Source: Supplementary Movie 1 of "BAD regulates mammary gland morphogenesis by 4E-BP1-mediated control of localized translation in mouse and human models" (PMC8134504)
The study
The authors ask what BAD, best known as an apoptosis sensitizer, and its phosphorylation at three serines do in mammary gland development, using mutant mice, mouse organoids and human MCF10A breast epithelial cells grown in 3D.

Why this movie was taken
In a Matrigel:collagen-I gel, MCF10A cells form multicellular cysts whose edge cells can extend protrusions into the matrix, an early step of tube formation. The movie compares two lines made from BAD-knockout MCF10A cells. Left panel, WT: wild-type human BAD put back. Right panel, 3SA: BAD with the three serines changed to alanine, so it cannot be phosphorylated there. Bright-field time lapse, no fluorescent marker. Imaging starts on day 3 of culture and runs 24 h; the clock is printed in each panel (25 frames, so about 1 h apart). Asterisks were added by the authors: red for protrusions they scored as stable, green for unstable. No scale bar is shown.

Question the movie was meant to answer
How do the protrusions of cysts behave over a day in each line, in number, length and lifetime?

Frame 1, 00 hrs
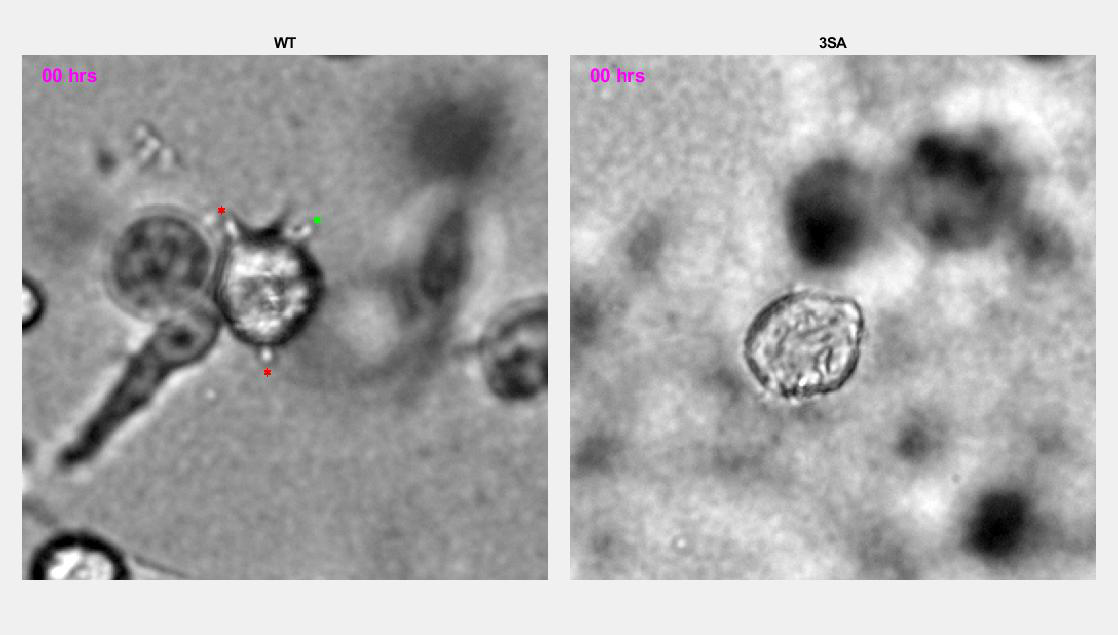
Each cyst is a small cluster of MCF10A breast epithelial cells, three days into growth in a mixed gel. In 3D culture generally, Matrigel supplies laminin-rich basement-membrane cues that favour compact, rounded cysts, while fibrillar collagen-I gives edge cells something to grip and pull. An edge cell pushes out an actin-driven protrusion, and whether it persists probably depends on adhesion to the matrix and continued supply of cytoskeletal material. The experiment asks whether BAD's three serines matter here. In other work, their phosphorylation favours 14-3-3 binding and restrains BAD's pro-apoptotic action; 3SA cannot be modified at these sites.

The WT cyst is already engaging the matrix: short, narrow protrusions leave its edge at two neighbouring points, with a smaller one on the opposite side, so outgrowth began before imaging. The authors score two as stable and one as unstable, a verdict this single frame cannot test. Beside it, a long tapering cell or process extends from near a rounded neighbour, showing that elongation is possible in this gel.

The 3SA cyst is compact and slightly angular, with no clear protrusion in focus. It looks intact rather than fragmented, so nothing suggests it is dying. Extensions above or below the focal plane could be missed.

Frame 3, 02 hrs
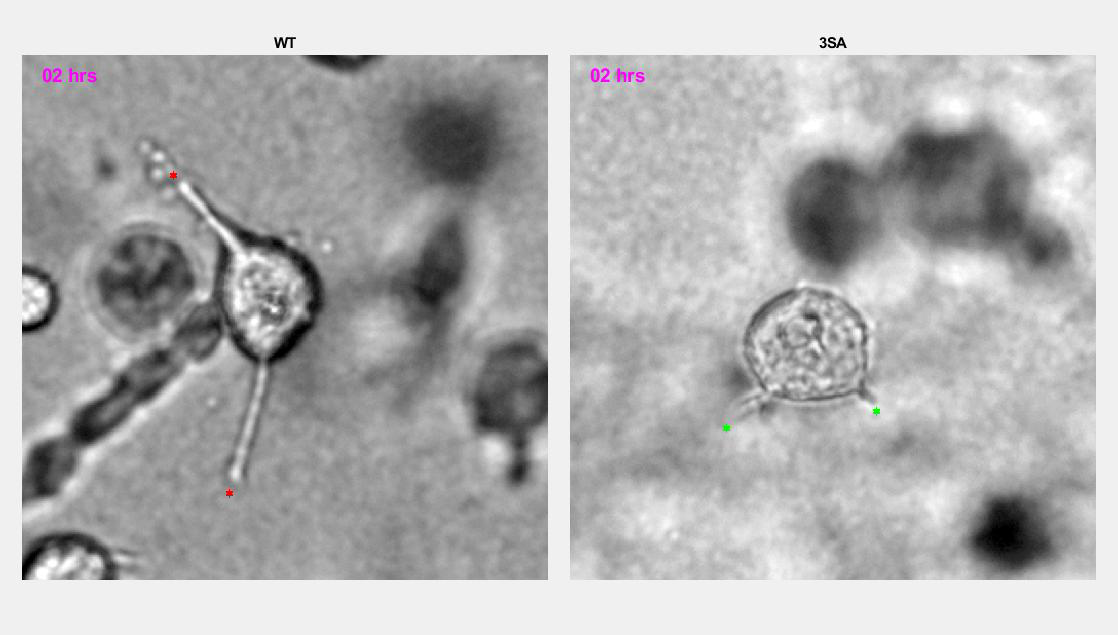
The WT cyst is consolidating its outgrowth into two protrusions. The two stubs scored as stable lengthen steadily over both hours, and the lower one is now roughly a cyst diameter long. The unstable one has disappeared, and another on the flank came and went within the interval. Edge cells therefore seem to probe at several sites and keep few, probably where integrin adhesions hold collagen firmly enough for actin assembly, perhaps with microtubule support, to keep extending the shaft. The cyst now tapers into the upper shaft, consistent with pulling on the matrix, though cytoplasm moving into its base would look similar.

The 3SA cyst can also start protrusions: two appear at its lower corners by 1 h and lengthen modestly by 2 h, with the edge between them flattening. Loss of the three phosphorylation sites thus does not abolish initiation here. Both are scored unstable, but neither has retracted yet.

The neighbouring WT-line process has lengthened and looks segmented, possibly a row of cells.

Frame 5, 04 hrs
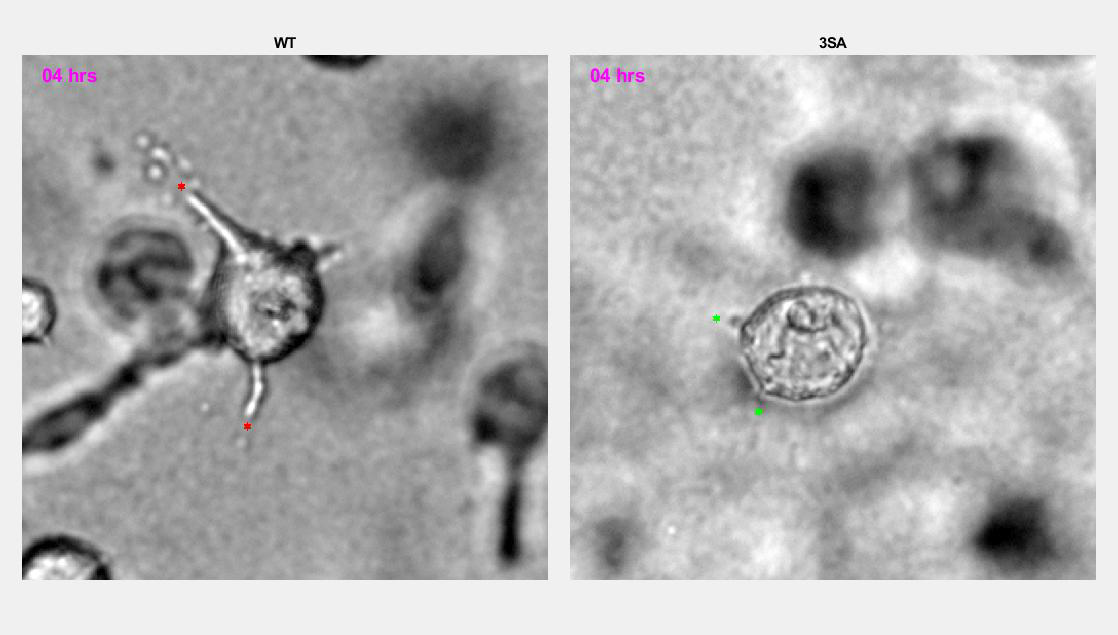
The WT cyst is now pulling back its outgrowths without losing them, so "stable" here means persistent rather than steadily growing, and my earlier picture of consolidation was too simple. The lower protrusion retracts through both hours, losing about a quarter of its 02 h length by 03 h and over half by 04 h. It also bends, which suggests it is not under strong tension, perhaps because its tip adhesion released while actomyosin drew the shaft back. By 04 h one small round body lies on the path it has vacated, possibly membrane shed as the tip withdrew; in other migrating cells, retraction fibres leave vesicles behind (PMC11473597). The upper one shortens slightly. The small bodies beyond its tip cannot come from this retraction, because they already lay in the gel at 00 h, before it reached that far. Meanwhile, the opposite flank puts out a new bulge with short projections by 04 h, so the cyst is still probing. A neighbouring WT-line cyst keeps lengthening its own process, so retraction is local, not culture-wide.

The 3SA cyst loses one corner protrusion by 03 h, and the other shrinks to a stub by 04 h as a tiny new one appears on its side. It rounds up but looks intact: initiation continues, while persistence is poor.

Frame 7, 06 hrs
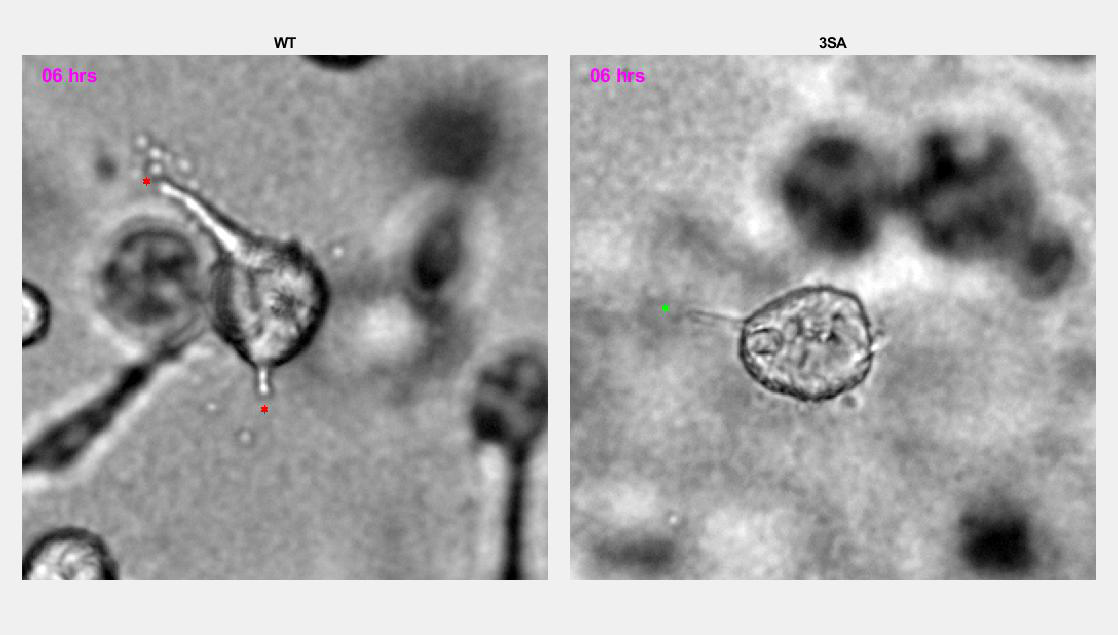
The WT cyst is now favouring one protrusion over the other. The upper shaft regrows toward the small bodies that have lain in the gel there since the start, on a slightly different heading from its 02 h course, so it probably opens fresh matrix rather than simply re-entering an old track. The cyst edge draws out into its thickened base. The lower shaft straightens and shortens, mostly in the second hour, to a stub, with the single body still lying beyond it on its former path, and the flank projections are gone by 05 h. Competition for a shared actin and membrane supply could explain this, but so could independent loss of grip at each site.

The 3SA cyst becomes more active, with three protrusions at 05 h. The tiny side stub grows over both hours to nearly half a cyst diameter, so "persistence is poor" was too sweeping. The opposite one shrinks to a stub, and the pointed lower edge rounds off. The surviving shaft is thinner than the WT one, but the cyst tapers toward it and its contents rearrange. Extension itself therefore seems possible without the three phosphorylation sites; durability remains untested.

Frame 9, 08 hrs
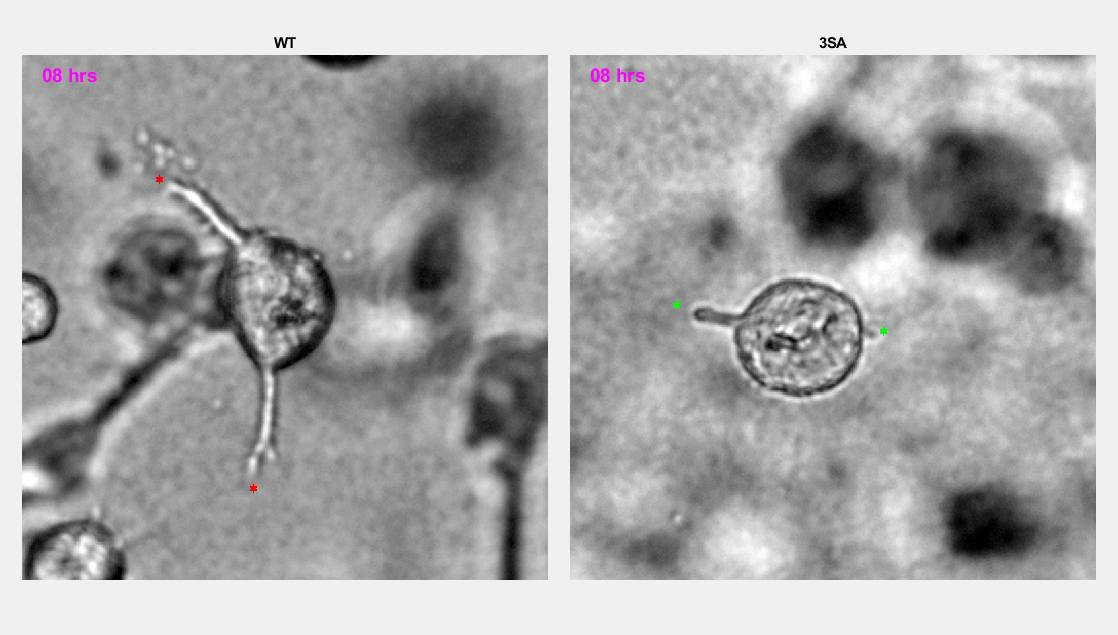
The WT cyst rebuilds the protrusion it had nearly lost, so its apparent preference for one shaft at 06 h was temporary. The lower stub barely grows in the first hour, then shoots out to almost a cyst diameter by 08 h and splits into short branches at its tip. Such a burst probably means the base stayed primed for actin assembly. The shaft leaves from the same base but runs about one shaft width beside its 02 h path, so an old track may guide it loosely at most, and the fork probably tests collagen in two directions. The upper shaft slims at its base but keeps most of its length, which weakens the idea of strict competition for a shared supply.

The 3SA cyst keeps its longest protrusion, but as a shorter, thicker, blunt-ended shaft, perhaps stalled or partly retracted, though a focus change could exaggerate the thickening. The opposite stub persists without elongating, and a lower one appears at 07 h and is gone by 08 h. The cyst rounds up and its contents rearrange, suggesting little net pull on the matrix, while it remains intact.

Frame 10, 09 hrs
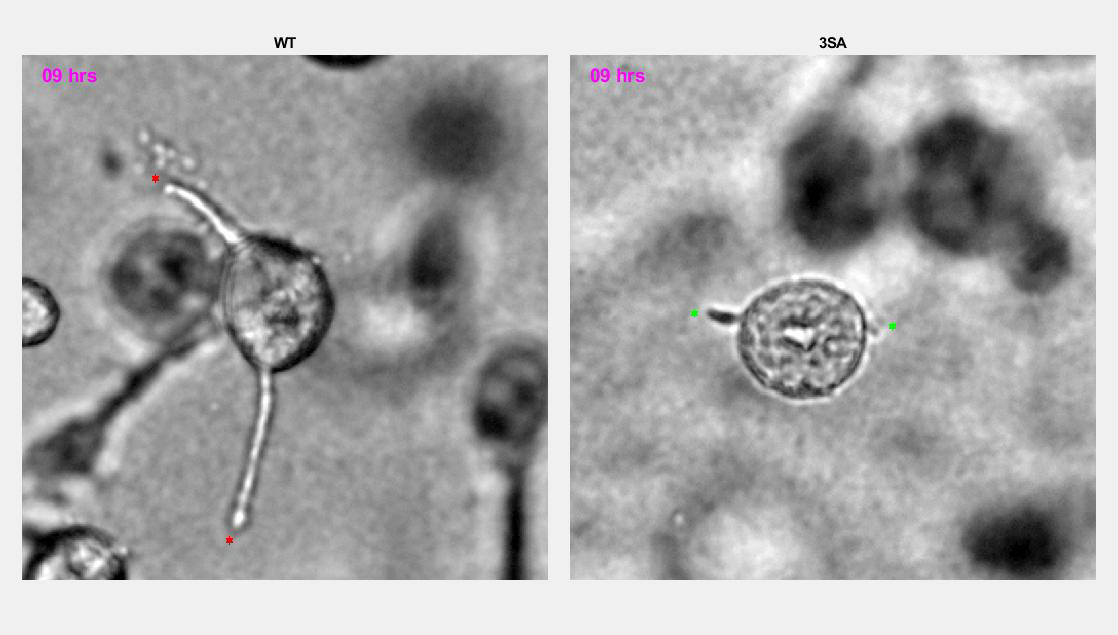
The WT cyst commits its lower protrusion to a single path. The two short branches at its tip have become one slightly swollen end, and the shaft has lengthened by about half, to more than a cyst diameter. Probably one branch held the collagen while the other was withdrawn, letting actin assembly concentrate at one tip, though the hourly interval hides the sequence. The shaft is nearly straight, consistent with tension along it. The upper shaft keeps its length but looks thinner, so one protrusion can grow without the other collapsing.

The 3SA cyst continues to withdraw its longest protrusion, now a short, dark peg about a quarter of a cyst diameter long. This supports partial retraction, rather than mere stalling, at 08 h. The opposite stub persists with perhaps slight growth, and the cyst is almost circular, suggesting little net pull on the gel. Its bright centre could be an opening lumen, but a focus shift could produce it too.

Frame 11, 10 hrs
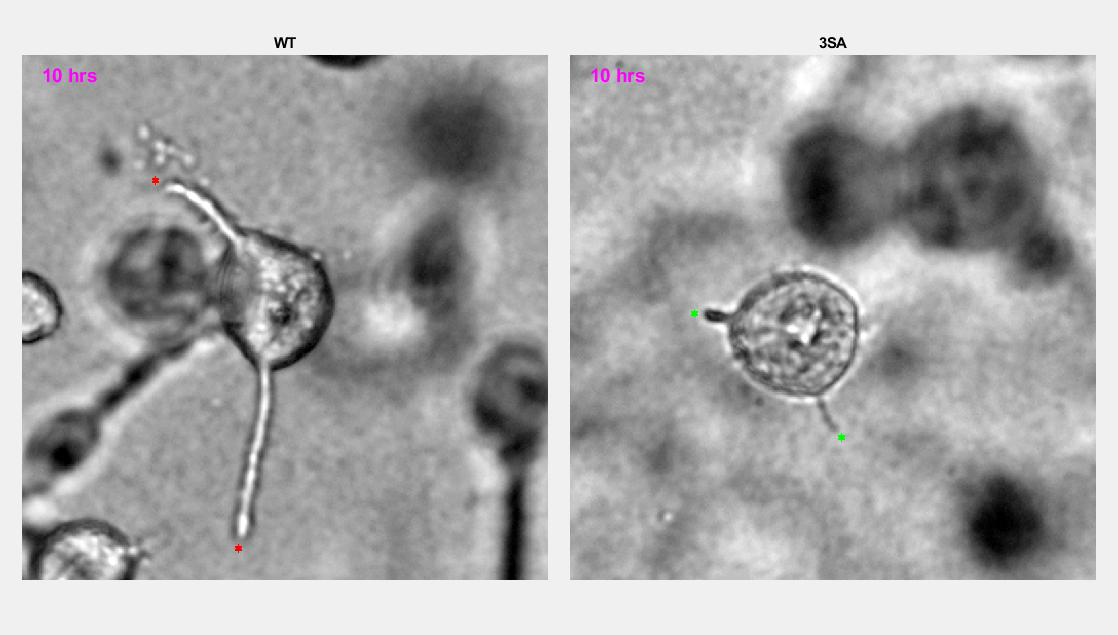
The WT cyst is now maintaining its two protrusions rather than remodelling them. The lower shaft gains only a little length, so its rapid outgrowth has slowed, while the upper one holds its length. Along the flank facing its rounded neighbour, the cyst's granular part draws inward and leaves a smooth, translucent margin. The fine lines there, already faintly visible at 09 h, run along the border between the shaft bases and may be tensed cortex or a flattened cell edge. Long-lived shafts are consistent with firm anchorage at their tips, while the change in the flank probably reflects cells rearranging inside the cyst.

The 3SA cyst is swapping one short-lived protrusion for another. The stub opposite the peg is reduced to a trace, and a new thin one, about a quarter of a cyst diameter long, has emerged from the lower edge. Initiation thus remains active, with turnover again within an hour. The peg has stopped shortening, and the cyst tapers toward it while the far edge flattens, so the near-circular outline at 09 h was temporary. Tapering suggests some grip at the peg, but the cyst moves no closer to it relative to the surrounding gel, so a net pull on the matrix is not shown.

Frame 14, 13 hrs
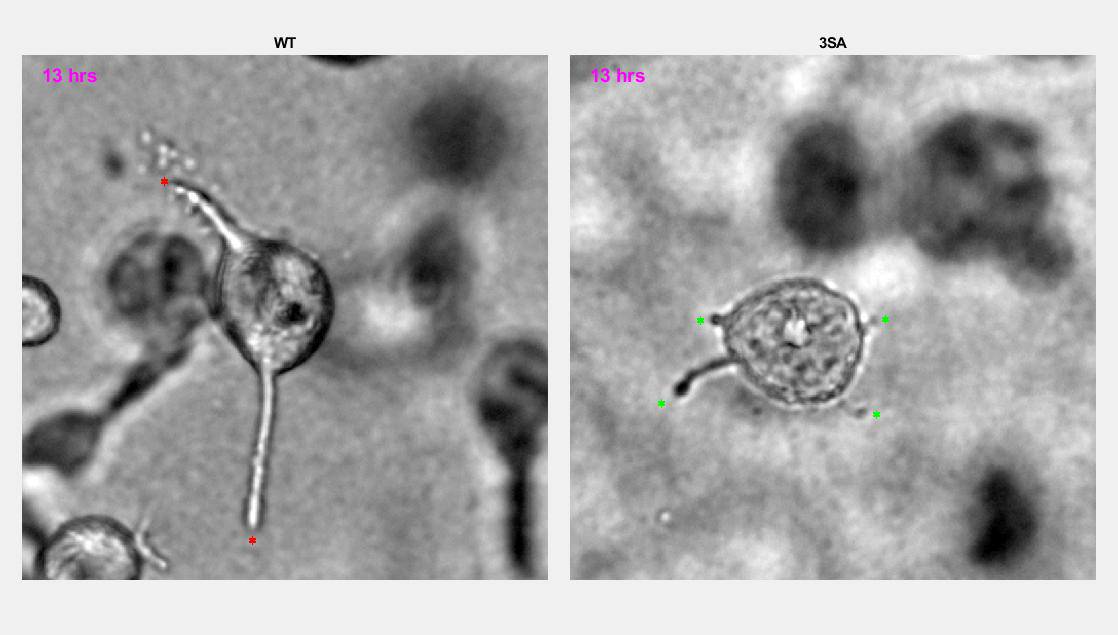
The WT cyst is holding its two protrusions in place, so persistence no longer depends on net growth. The lower shaft stays straight and loses less than a tenth of its length over three hours, probably with adhesion at the tip balancing contractile pull. The upper shaft thickens at its base as the cyst body tapers into it, consistent with cytoplasm or a cell moving outward, and the small bumps along its side become more prominent. The translucent flank regains contents by 11 h, while the fine lines along its border remain, so they probably mark a lasting cell edge or contact rather than brief tension.

The 3SA cyst is initiating more protrusions but keeping most of them short, with four scored at once from 11 h. By 11 h, the thin lower one is gone, the peg is a stub, and a knob-tipped shaft about half a cyst diameter long has appeared. It lasts through 13 h with little net growth, and the cyst tapers toward it, suggesting some grip. Projections on the lower edge turn over within an hour or two, and the one seen at 12 h is only a small body off the edge by 13 h. The peg's stub, by contrast, never disappears, so the site first used at 04 h stays occupied although its length is not held. The bright centre persists, making a purely transient focus effect less likely, though a lumen remains unproven.

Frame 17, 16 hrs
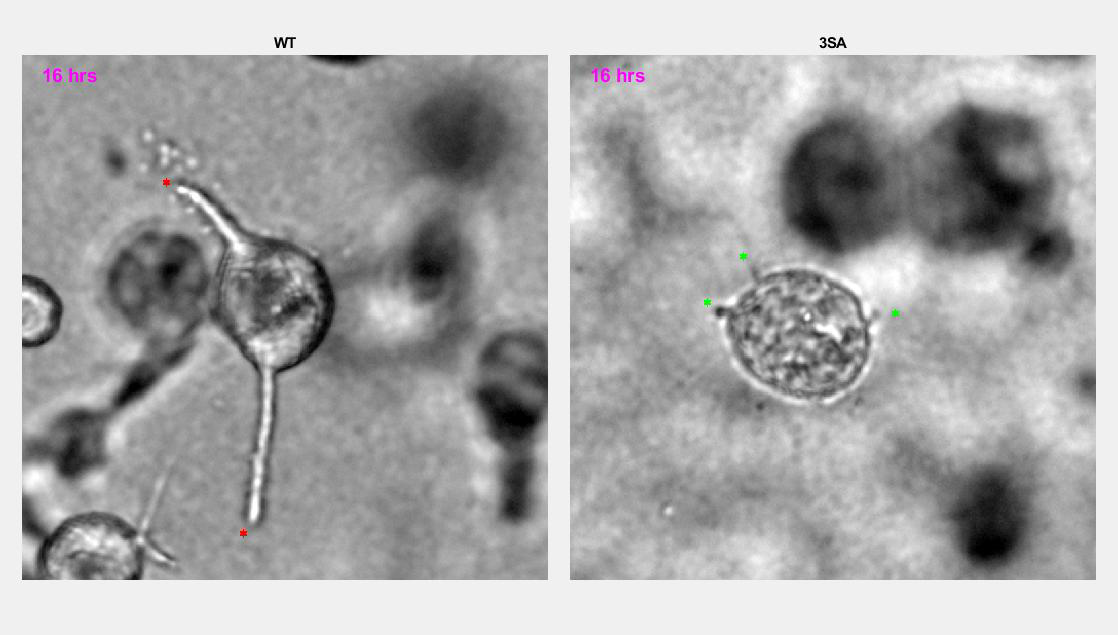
The 3SA cyst loses its longest protrusion while the WT cyst keeps both of its own, the clearest contrast in durability so far. The knob-tipped 3SA shaft shortens to little more than half by 14 h and is gone by 15 h, having lasted about four hours. Probably its tip lost grip and the shaft was drawn back in, since the cyst then rounds up, consistent with released tension. Off the lower edge, the small body left where a projection stood at 12 h is no longer scored by 16 h, though faint specks stay in the gel, perhaps shed membrane. On the upper edge a nub at 15 h becomes a thin projection by 16 h. Two side stubs persist for all three hours without growing, so sites can outlast any one extension. The bright centre moves off-centre and narrows, suggesting internal rearrangement or rotation rather than a settled lumen.

The WT shafts shorten only slightly, and the upper one's side bumps become fewer. Among WT-line neighbours, one extends a fine branch while another's out-of-focus process shortens, so persistence is not universal in this line.

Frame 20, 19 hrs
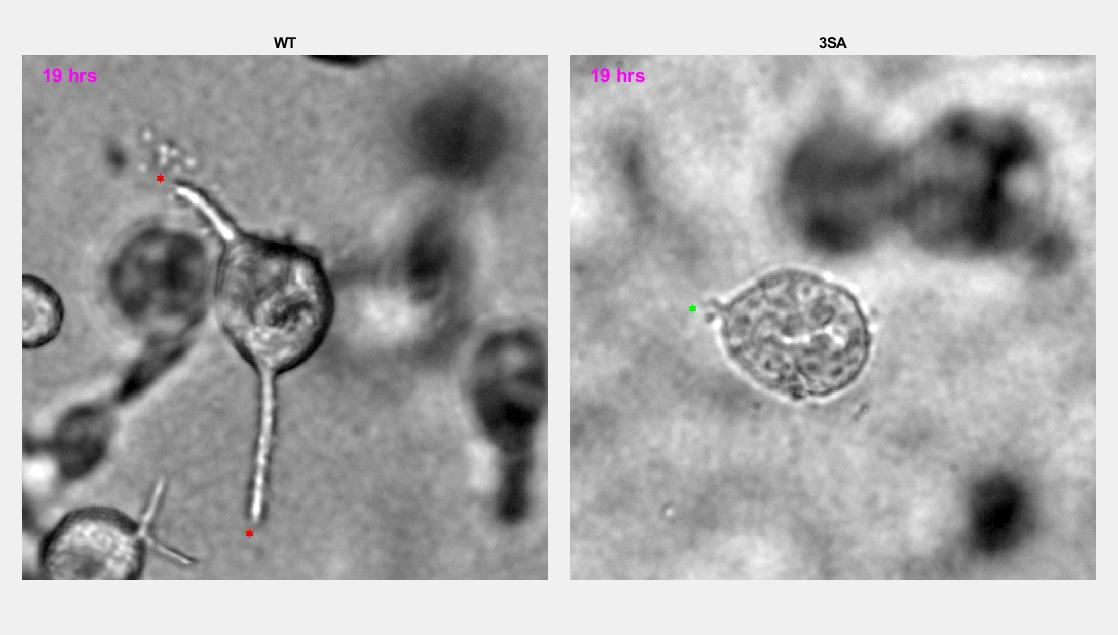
The 3SA cyst is losing protrusions faster than it replaces them, while the WT cyst simply maintains its pair. In the 3SA cyst, the thin upper projection is gone by 17 h, so it lasted about two hours at most. One side stub is no longer scored by 18 h, leaving only a small body just off the edge. The other stub survives but stays short, its end carrying two small knobs by 19 h, and the cyst draws out toward it. This is the site that carried the longest shaft at 06 h, so it can elongate; for now it seems to keep some grip without net growth, perhaps because actin assembly there barely offsets retraction.

Inside, the bright area spreads from near one edge into a narrow, branched cleft across the middle. This could be an opening lumen or gaps between rearranging cells, and a focus shift may contribute. The cyst remains intact, with no sign of widespread death.

The WT shafts barely change length, consistent with lasting anchorage, while small bumps along the cyst's upper edge suggest continued surface activity. A neighbouring WT-line cyst modestly lengthens one branch of its forked process.

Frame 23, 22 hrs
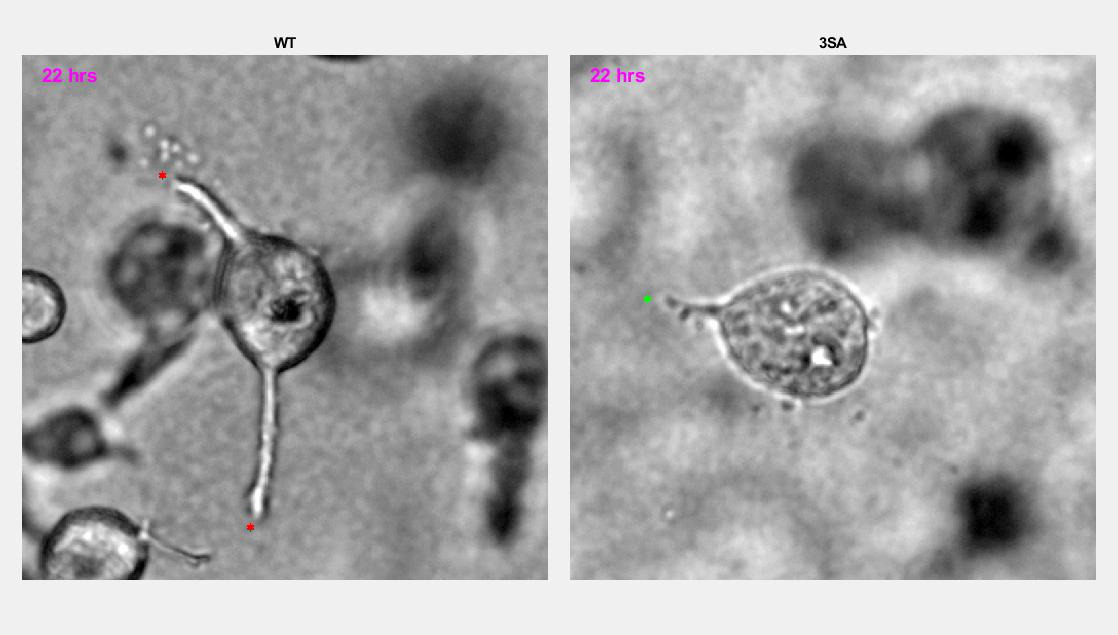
The 3SA cyst turns its long-lived side stub into a real protrusion again, at the site that carried its longest shaft at 06 h. The stub carries small knobs and gains little by 20 h, then shoots out to about a third of a cyst diameter by 21 h. It holds or slightly exceeds that length at 22 h while its tip forks. The cyst was already drawn out toward this site, so it probably kept enough grip to support a second burst of actin assembly, with the fork now testing new attachments. The site has been occupied in every frame since 04 h, so what changes there is length, not presence. Inside, the branched cleft gives way to one compact bright space near the opposite edge, possibly a coalescing lumen, although cell movement or focus could also contribute.

The WT cyst keeps both shafts. The lower one barely changes in length while its tip swells, so the ends stay active even when length is nearly stable. A neighbouring WT-line cyst loses most of one branch of its fork but keeps the other, showing selective retraction.

